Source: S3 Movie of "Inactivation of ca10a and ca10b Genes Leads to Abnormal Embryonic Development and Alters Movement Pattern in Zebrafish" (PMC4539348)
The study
The authors examine where ca10a and ca10b, which code for carbonic anhydrase related proteins, are expressed in zebrafish, and reduce their function with antisense morpholinos or CRISPR/Cas9 to study their role in development and behaviour.

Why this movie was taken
It is part of the close-up swim pattern analysis. It shows 5-day-old larvae injected with a ca10b morpholino. The text indicates a splice-blocking morpholino (ca10b-MO2) at a low dose, chosen so that gross body defects would not themselves explain the swimming; the dose is given as 100 µM in one place and 50 µM in another. Larvae were placed five to a dish in embryonic medium, left to settle for 2 min, and recorded through a stereomicroscope. The view is a single greyscale panel with no fluorescent marker; two larvae are in view in the first and last frames. Wild-type and ca10a morphant larvae are in separate movies. No clock or scale bar is visible in these frames, the frame interval is not stated, and many frames are repeats.

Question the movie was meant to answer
How do larvae with reduced ca10b move and hold their bodies?

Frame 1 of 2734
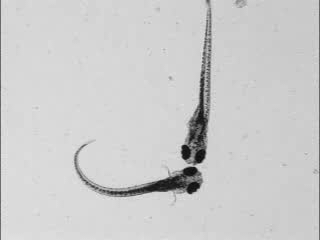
Two zebrafish larvae at 5 days carry the circuit being tested. In a larva this age, hindbrain neurons start swimming, spinal interneurons drive motor neurons on left and right in alternation, and the segmental trunk muscles bend the tail in waves that travel from head to tail. Balance signals from the inner ear, with the cerebellum, keep the body upright, and the swim bladder gives lift. Ca10b belongs to the carbonic anhydrase family but is thought to lack catalytic activity; other work links CA10 to neurexins at synapses, so lowering it could disturb neural control rather than pH. The movie asks whether these morphants still produce alternating strokes and steady posture.

The bodies look grossly well formed, with pigmented eyes, melanophores and an elongated trunk, as intended with a low dose. One larva lies nearly straight, its trunk muscle segments showing as repeated fine bands. Its neighbour, head almost touching, holds both pectoral fins out and bends its tail into a hook toward one side, mostly in the rear half, while the head and anterior trunk stay fairly straight. That hook could be one phase of a stroke, a sustained one-sided contraction or a fixed body curve; only later frames can separate these.

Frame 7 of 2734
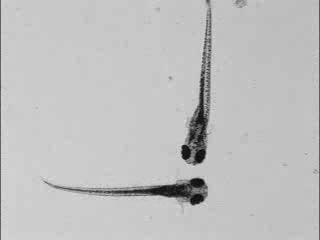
The larva with the hooked tail straightens out, so the hook was a reversible posture, not a fixed body curve. Its rear trunk unbends within the first few frames and then holds nearly straight, while its head swings away from its neighbour and moves slightly forward. Head and tail turn in opposite senses, as expected when a body uncurls against water.

The muscles on the bent side must have relaxed. Contraction on the opposite side, driven by alternating spinal circuits, probably helped, though recoil of the stiff notochord could also contribute. The tail tip still curves toward the original side, perhaps the end of a wave passing off the tail. No opposite bend is visible, so alternation is not yet shown, and repeated or missing frames could hide one.

The pectoral fins are held closer to the body than before, which often accompanies fast swimming in larvae. The neighbour extends the pectoral fin on its left flank as this happens, although its head and trunk stay in place. Its fin motor neurons may have answered the nearby movement, but the fin could also have opened spontaneously or been pushed out by the flow.

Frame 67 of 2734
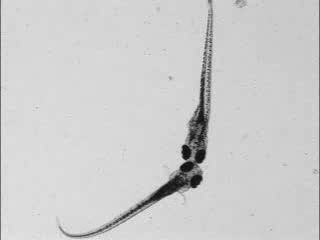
The larva closest to its neighbour rests, then bends again to the same side as before. During the rest its trunk stays nearly straight while the pectoral fins change position, so fin motor neurons are active with little axial drive. The curved tail tip lingers, then straightens gradually, which fits slow relaxation better than my earlier idea of a wave leaving the tail. The neighbour draws its extended fin back out of sight during this rest, so the fin's opening was brief.

The head then swings abruptly toward the neighbour as the middle of the trunk bends to that side, with the tail behind it still nearly straight. Next, the anterior trunk straightens while the bend appears near the end of the tail as a hook. This order, mid-trunk before tail, fits a contraction travelling from head to tail, with front segments relaxing as rear motor neurons fire.

Because the hook recurs on the same side with no opposite bend visible, left-right alternation remains unproven; strokes between frames could be missed. The neighbour's trunk and head barely move although the heads nearly or actually touch, so no escape response is seen.

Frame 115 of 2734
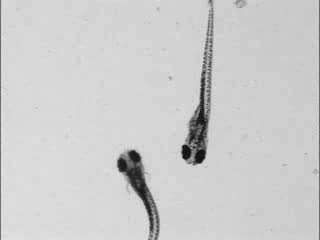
The second hook releases quickly: the larva's trunk is straight within a few frames as far as it can be seen, which favours a passing stroke over contraction held in the rear segments, although the end of the tail now lies outside the field. The larva then rests with little axial drive, though its pectoral fins keep shifting. In other larval studies, fin beating stirs fluid along the skin and aids gas exchange (PMC4097112).

The rest ends with a bend of the head and anterior trunk toward the side of the earlier hooks, while the tail behind stays almost straight. By the next sampled frames the larva has swung its head roughly a quarter turn to that side and pulled clear of its neighbour, with its trunk bent to the same side. Contraction that starts in front is what a head-to-tail motor wave predicts. Hindbrain turning neurons probably drove strong contraction on that side while commissural inhibition silenced the other. Its blurred head may be still moving or tilted out of focus.

Repeated same-side bends could mean biased motor output, but a routine turn would look similar and an opposite stroke could be missed. The neighbour stays still, so this departure triggered no visible response.

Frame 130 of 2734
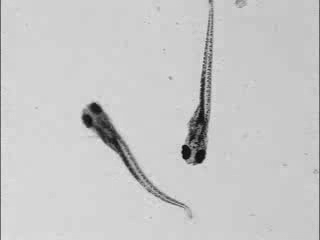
The larva now produces a stroke to the opposite side, so its spinal circuits can still alternate left and right, which earlier notes left open. The first bend shifts from mid-trunk into the rear tail as the front straightens. The trunk behind the abdomen then curves toward its neighbour, while the fin at the tail tip still flexes the other way. This fits a head-to-tail wave: motor neurons fire in successive segments while commissural inhibition hands activity across the midline. The tip's flexion may be the end of the earlier bend, water drag on the sweeping fin, or both.

The strokes produce thrust, carrying the head forward by roughly a third of a body length. The pectoral fins, spread at the start, are barely visible and are probably folded. The larva also rolls as it swims: its belly bulges out on its left, and the pigment stripes along its trunk separate as they do in a body seen partly from the side. Both eyes stay in view, so the roll is partial. Strong turns may tip a larva briefly, so this alone does not show that balance control is weak. The neighbour does not move.

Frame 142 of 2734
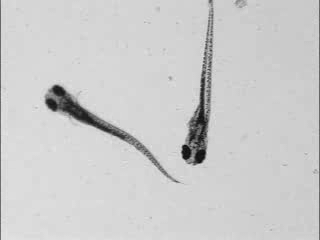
The larva carries the wave into another half-cycle, now bending mid-trunk to the side of the original hooks. The bend toward its neighbour slides into the tail end and survives only as a small curl at the tip, while the opposite curve forms farther forward. Two opposite bends at different positions along one body strengthen the case for a head-to-tail wave. Excitatory spinal neurons probably recruit motor neurons segment by segment, while commissural inhibition alternates the sides. Lowering ca10b has not abolished this pattern here, though repeated frames prevent reading its beat rate.

The wave propels the head forward about a quarter of a body length, and the heading turns slightly away from the motionless neighbour. The pectoral fins are faintly visible on both sides, so any folding was brief or my earlier inference was wrong. In other larvae, they beat during slow swimming, but braking is also possible. The belly bulge is less lopsided, suggesting that the possible roll has eased.

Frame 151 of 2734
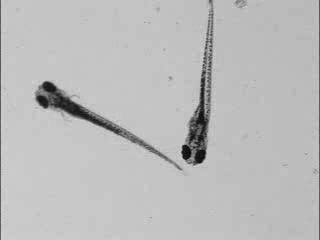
The larva ends its swim bout and coasts to a near stop, so its axial circuits can switch off as well as alternate sides. The mid-trunk bend is nearly gone by the next sampled frame and no opposite bend replaces it, although missing frames could hide a small final stroke. Reticulospinal drive from the hindbrain has probably fallen, silencing the spinal rhythm, while muscle relaxation and notochord recoil straighten the body. The head advances less than a tenth of a body length, mostly at first, as expected when drag overcomes a larva's small momentum.

Both pectoral fins now stand out on the two sides, which supports braking or steadying more than slow-swimming beats, since the trunk is no longer undulating. The trunk pigment remains heavier along one side, so a slight roll may persist, but both eyes stay in view. A slight rear curve remains. The neighbour stays still even with this larva's tail tip beside its head.

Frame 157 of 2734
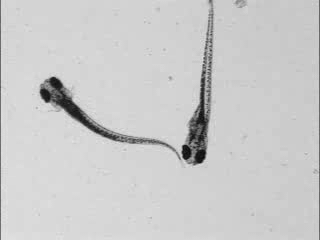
The larva re-engages its axial circuits. Its nearly straight body becomes S-shaped, with the mid-trunk curved toward the neighbour's side and the tail tip flexed the opposite way. This side is opposite to the original hooks, so it is a second instance of that stroke and weakens the idea of purely one-sided output. Hindbrain drive probably restarted segmental contraction on this side, while the tip may carry an opposing bend or simply lag in the water. The stop in my last note may have been a pause or glide within a bout, or this may be a new bout; repeated or missing frames hide the interval.

The head turns roughly 15 degrees and shifts sideways toward the bent side without advancing, fitting a turn or a stroke just beginning. Both pectoral fins stay out, so they are not reserved for coasting. The uneven trunk pigment persists, compatible with slight roll. The neighbour remains still despite the tail tip lying beside its head.

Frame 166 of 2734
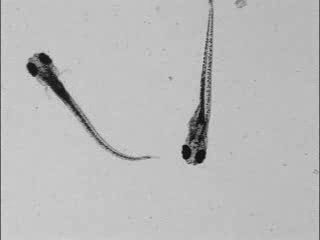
The larva turns its new bend into thrust: the curve toward the neighbour's side leaves mid-trunk and travels into the rear tail while the trunk ahead of it straightens. Front segments have probably relaxed as motor neurons farther back fire, the usual head-to-tail delay, although passive bending against water may help carry the curve at the thin tail. The tip's opposite flexion fades almost completely as this bend arrives, so it was transient, either the remnant of an earlier half-cycle or lag in the water.

The head advances roughly a sixth of a body length and turns about 10 degrees farther toward the bent side, supporting the earlier reading of a stroke just beginning. No new opposite bend appears in the front, so this may be a single turning stroke, or the next half-cycle has yet to start. Both pectoral fins remain out as the body advances, which weakens braking as their main role here. The neighbour stays still as the tail tip withdraws from its head.

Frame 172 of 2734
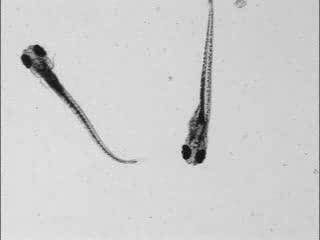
The larva starts the next half-cycle, so the stroke is probably part of an alternating swim rather than the single turning stroke I left open. Its bend toward the neighbour's side retreats into the last part of the tail, while a shallow opposite curve appears in the mid-trunk just ahead of it. Motor neurons on the second side have probably begun firing as front segments on the first side fall silent, repeating the opposite-bend pattern seen earlier. Some of this gentle counter-curve could be passive, as the trunk recoils while the tail pushes against water.

The tail tip sweeps inward and the head advances only about one-twentieth of a body length, with almost no further turn, so the larva has shifted from turning to modest forward thrust. The pectoral fins lie closer to the body than before, probably pulled in by their adductor muscles, which reduces drag, or caught mid-beat. All of this occurs in one step, and the body then holds the pose, probably a repeated frame. The neighbour remains still.

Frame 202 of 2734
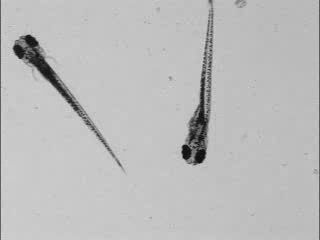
The larva ends the swim bout and holds a straight, resting posture. Its tail curve weakens slightly, then disappears in one sampled step, while the shallow mid-trunk counter-curve fades without growing or travelling tailward. That weakens my last note's claim of a new half-cycle: the counter-curve may have been a weak final contraction or passive recoil, although a brief stroke could fall between frames. Hindbrain drive to the spinal rhythm has probably dropped, letting muscle relaxation and notochord stiffness straighten the body.

The head glides forward less than a tenth of a body length, then stops as drag absorbs its momentum. Both pectoral fins spread as it slows, consistent with braking, and keep making small shifts once the body is still, so their motor neurons seem active without axial drive. The trunk's dark pigment lies more clearly along one side, suggesting a slight roll at rest, but both eyes remain visible and balance is not obviously lost. The neighbour stays still.

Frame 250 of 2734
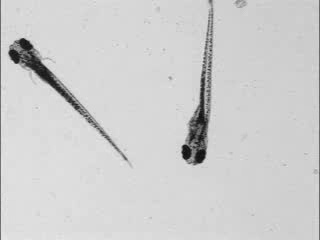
The larva breaks its rest with a brief axial bout that turns it in place. It first shows two opposite bends at once: the mid-trunk curves away from its neighbour while the rear tail hooks toward it. The hook then shrinks into the tip as the mid-trunk bend grows shallower and shifts slightly tailward, and the body straightens. This again fits segmental motor drive passing down the cord with left-right alternation, so ca10b reduction has not removed that ability here, though the first bend was missed.

The body rotates roughly 6 degrees away from the neighbour about its middle, with almost no net advance, so this weak bout made turning force rather than useful thrust. Low or quickly ended hindbrain drive is a possible cause; ordinary small turns could look the same.

The two pectoral fins act differently during the bout: the fin on the neighbour's side, outside the turn, sweeps forward, while the inner fin lies closer to the body. In other larvae the outer fin also opens further during small orienting turns (PMC3281131). Both then settle spread at rest. The trunk pigment remains heavier on one side, so a slight resting roll is still possible. The neighbour stays motionless.

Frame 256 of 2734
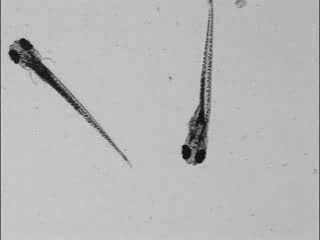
Both larvae stay at rest, so neither axial circuit visibly drives a stroke. The larva that just turned keeps its trunk straight and its pectoral fins spread in the same position, without the small shifts seen in earlier rests. Its swim motor neurons are probably quiet, while fin muscle tone or passive support holds the fins out. Because repeated frames are common here, this stillness says little about how long it can hold a posture.

The field is darker than a few frames ago, but the same flicker has run through the movie from its first frames, during rests and bouts alike. It is therefore lamp or camera flicker rather than a dark flash, and the lack of a turn says nothing about vision. The uneven trunk pigment persists, leaving a slight resting roll possible but unproven.

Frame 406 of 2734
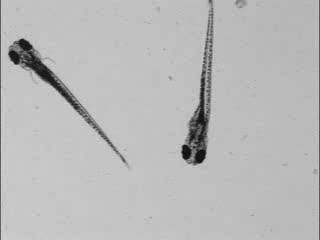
Both larvae stay at rest over this much longer stretch, with no swim bout or abrupt turn in the sampled frames, so the spinal swim rhythm seems to be silent. Hindbrain drive is probably below the threshold for a bout. In other larvae at this age, pauses between bouts are normal, and with an unknown frame interval this one cannot be called abnormally long. The pectoral fins stay spread with no clear beat, unlike the shifting fins of earlier rests.

The recently active larva does change, but very slowly. The trunk just behind the gut bows toward its right by a little over 1% of body length while head and tail shift toward its left. The belly pigment lies on its left, so its left side is probably tilted up. In other larvae a roll triggers just such a slight bend near the swim bladder toward the raised side, driven through the midbrain nMLF and slow trunk muscle (PMC10006170). A weak version of that reflex is possible; a change in tilt that brings the arch of the back into view is another explanation.

Dark pigment stays offset to one side of both trunks, and the neighbour's belly bulges sideways. Both larvae may therefore rest slightly rolled, from weak balance control, poor lift or contact with the dish; this view cannot tell which.

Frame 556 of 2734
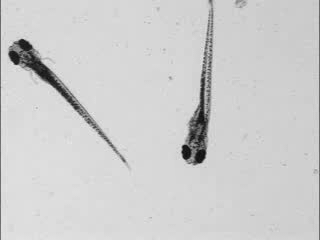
Neither larva swims: no bout, turn or clear pectoral fin beat appears in the sampled frames, so hindbrain drive and the spinal swim rhythm probably remain silent. The recently active larva keeps its fins spread in the same place, and the slow bowing of its trunk has almost stopped. A brief movement that returned to the same pose could fall between samples, and the unknown frame interval still prevents calling this pause too long.

Its eyes creep rather than jump. Their long axes turn inward relative to each other by only about 4 degrees over this whole stretch, far slower than a saccade. Slow drift of eye muscle drive could do this, but a small change in head tilt would alter their outlines in the same way.

The sideways offset of trunk pigment stays constant in both larvae. If it is a roll, it is a stable tilt that the slight bend of the swimmer's body has not corrected. A larva hovering in mid-water usually drifts or makes small corrections, so this nearly fixed posture suggests that both are probably resting on the dish bottom, which would let them stay tilted without active balance. Stillness alone cannot separate weak vestibular control, low swim bladder lift and ordinary rest.

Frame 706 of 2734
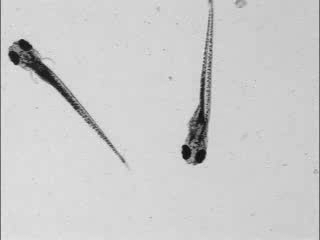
The larva that swam earlier moves its pectoral fins without starting a bout. Soon after this stretch begins, the fin nearer its neighbour sweeps forward and returns, and the other fin shifts at about the same time; both then settle back to their old spread posture. Fin motor neurons were therefore driven on both sides while the trunk made no swim bend and the head stayed in place. In other larvae, fin-only beats are uncommon in normal water and become more frequent when oxygen is low, which fits a role in stirring water over the skin (PMC4097112). Here they could equally be a small postural adjustment.

The contrast between the two animals is still informative. One larva has swum with alternating bends, so its lack of bouts probably reflects absent hindbrain drive rather than muscle or spinal cord that cannot work. The neighbour has extended one pectoral fin, early on, but has shown no axial stroke since the movie began, even when touched or nearly touched. Its swimming ability is untested: it could be resting, poorly responsive or unable to swim. The unchanged offset of trunk pigment in both still fits a stable tilt on the dish bottom, without proving a balance defect.

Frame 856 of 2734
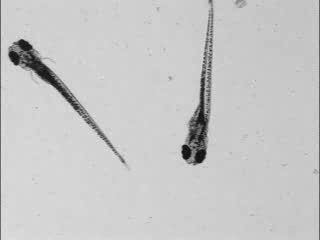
Neither larva moves visibly: the sampled frames show no axial bend, turn or clear pectoral fin beat, so the spinal swim rhythm probably remains silent in both. Head, tail tip and spread fins of the larva that swam earlier keep their positions, and the neighbour also holds its pose. Such complete lack of drift adds to the case that both are supported by the dish bottom rather than hovering, with the slight sideways offset of trunk pigment unchanged.

The swimmer's fins are now as quiet as its trunk, unlike in the early rests when they shifted without axial drive. Its fin and axial motor neurons may both be receiving little excitation, although brief beats between samples could be missed. Oxygen uptake need not suffer, since in other larvae of this age diffusion across the skin supplies much of the demand. Without a time scale or matched wild-type larvae here, this inactivity cannot be assigned to ca10b loss.

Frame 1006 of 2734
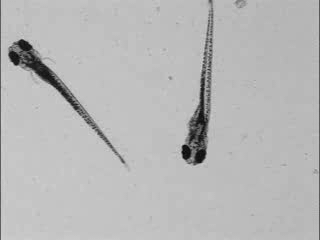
Neither larva visibly moves: the sampled frames show no axial bend, turn or pectoral fin beat, so both swim circuits probably remain quiet. The brightness flicker continues without drawing a response, and the slight sideways offset of trunk pigment is unchanged.

The two larvae do rest with different fin postures. The swimmer keeps both pectoral fins spread, while the neighbour shows no clear fin outline. The neighbour opened its left fin early in the movie and drew it back, so at least that fin is now folded against the body rather than missing. Steady adductor tone or simple passive elasticity could hold it there, and spread fins are therefore not a shared resting posture of these morphants. This difference could reflect the swimmer's recent activity or ordinary variation between larvae, and it does not reveal a ca10b effect by itself. The neighbour's ability to swim remains untested.

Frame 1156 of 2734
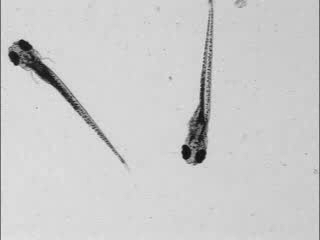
Both larvae remain at rest, with no axial bend, turn or clear pectoral fin beat, so hindbrain drive to the spinal swim circuits probably stays low. The swimmer's fins are still spread, and the sideways offset of trunk pigment persists in both animals, so the possible tilt is neither corrected nor worsened.

The eyes add a separate check on motor activity: in both larvae they keep the same angle relative to the head, with no gaze shift visible in the sampled frames. Zebrafish larvae of this age can make spontaneous eye movements, driven by brainstem circuits and eye muscles rather than the spinal cord. Their absence here could fit a generally quiet brainstem, but small or brief movements could be missed. Heartbeat and blood flow cannot be resolved either, so stillness alone does not reveal the neighbour's physiological state or show an effect of lowering ca10b.

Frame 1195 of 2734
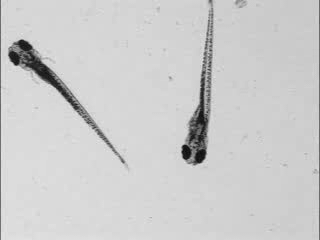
Neither larva swims: the trunks, eyes and the swimmer's spread fins keep their pose, so hindbrain drive to the spinal circuits probably stays below the threshold for a bout. The closely spaced samples make this quiet firmer than before. The swimmer's earlier bouts unfolded over several such steps and left it displaced or turned, whereas its head and tail tip now stay in place, so a hidden bout of that kind is unlikely. A twitch that returned to the same pose, or a gap covered by repeated frames, remains possible.

The offset of pigment along both trunks is also unchanged, still compatible with a stable tilt on the dish bottom. This stretch adds no new evidence about how lowering ca10b affects stroke pattern or balance.

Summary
In larval zebrafish, hindbrain neurons start swim bouts, spinal circuits alternate contraction between the left and right trunk muscles, and balance systems keep the body upright. No time scale is given, so times are frame numbers.

One ca10b morphant began with a hooked tail (frame 1), straightened by frame 7 and bent again to the same side, from mid-trunk into a tail hook (51–67). It began another bend at 111 and by 115 had turned about a quarter turn from its neighbour. It then swam with bends to both sides passing tailward, rolling partly (120–142), and coasted (151). Another bend moved into the tail (157–172) before it straightened (by 181) and settled tilted (by 202). A weak bout turned it in place (211–226). It then rested, apart from fin movements near 581–616 and a very slow bowing of the trunk. After the last note it moved its fins again (about 1211–1301) and made further bends (about 1526–1591, 1696–1716 and 2301), with its head displaced by only about 1% of body length.

The neighbour showed no axial stroke in the sampled frames, but opened one pectoral fin early (6–26).

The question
The movie answers partly. This morphant can bend to both sides, pass bends tailward, gain thrust, turn and stop (111–226), so reduced ca10b did not abolish these abilities in it. Its later bouts bent the body but did not carry it forward. Deep one-sided hooks are not unusual by themselves: a wild-type larva in the companion movie makes a similar one while turning (its frame 236). Large movements fill about 22% of sampled steps in the wild-type movie and 7% here and in the ca10a movie, but larvae entering the field and differing numbers make this a rough comparison. At rest the swimmer lay with fins spread, and both larvae appear tilted. Beat rate and speed cannot be measured because the interval is unknown and frames repeat. With one swimming larva, no feature can be assigned to ca10b loss.

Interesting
1. The neighbour answered near contact with no trunk movement, but opened its left pectoral fin just as the swimmer uncurled. The fin movement is clear; whether it was a response, spontaneous or passive is unknown. Calibrated touch and vibration tests, with high-speed video and motor nerve recordings, would separate these.

2. Both larvae keep belly or trunk pigment offset to one side, and neither shows the dark, rounded bulge behind the head, probably the inflated swim bladder, that is plain in the wild-type and ca10a larvae. The swimmer looks more level late in its swim (156–181) than at rest, then bows slowly so that head and tail lean toward its probably raised side. In other larvae such a bend rights a rolled body, and its mechanics depend on gas in the bladder (PMC10006170). A reflex that is active but ineffective is a guess; a changing view of a tilted body is the alternative. Side-view imaging of bladder and roll, with tilt tests, would decide.

3. The swimmer's eyes turned slowly inward, from about 13° between their long axes (256–281) to about 24° (1130–1196), and opened to about 6° after the later bends (1600–1615). The measured change is fairly firm, but head tilt could cause it. Higher magnification eye tracking in upright larvae, with sibling controls and ca10b mutants, would help.

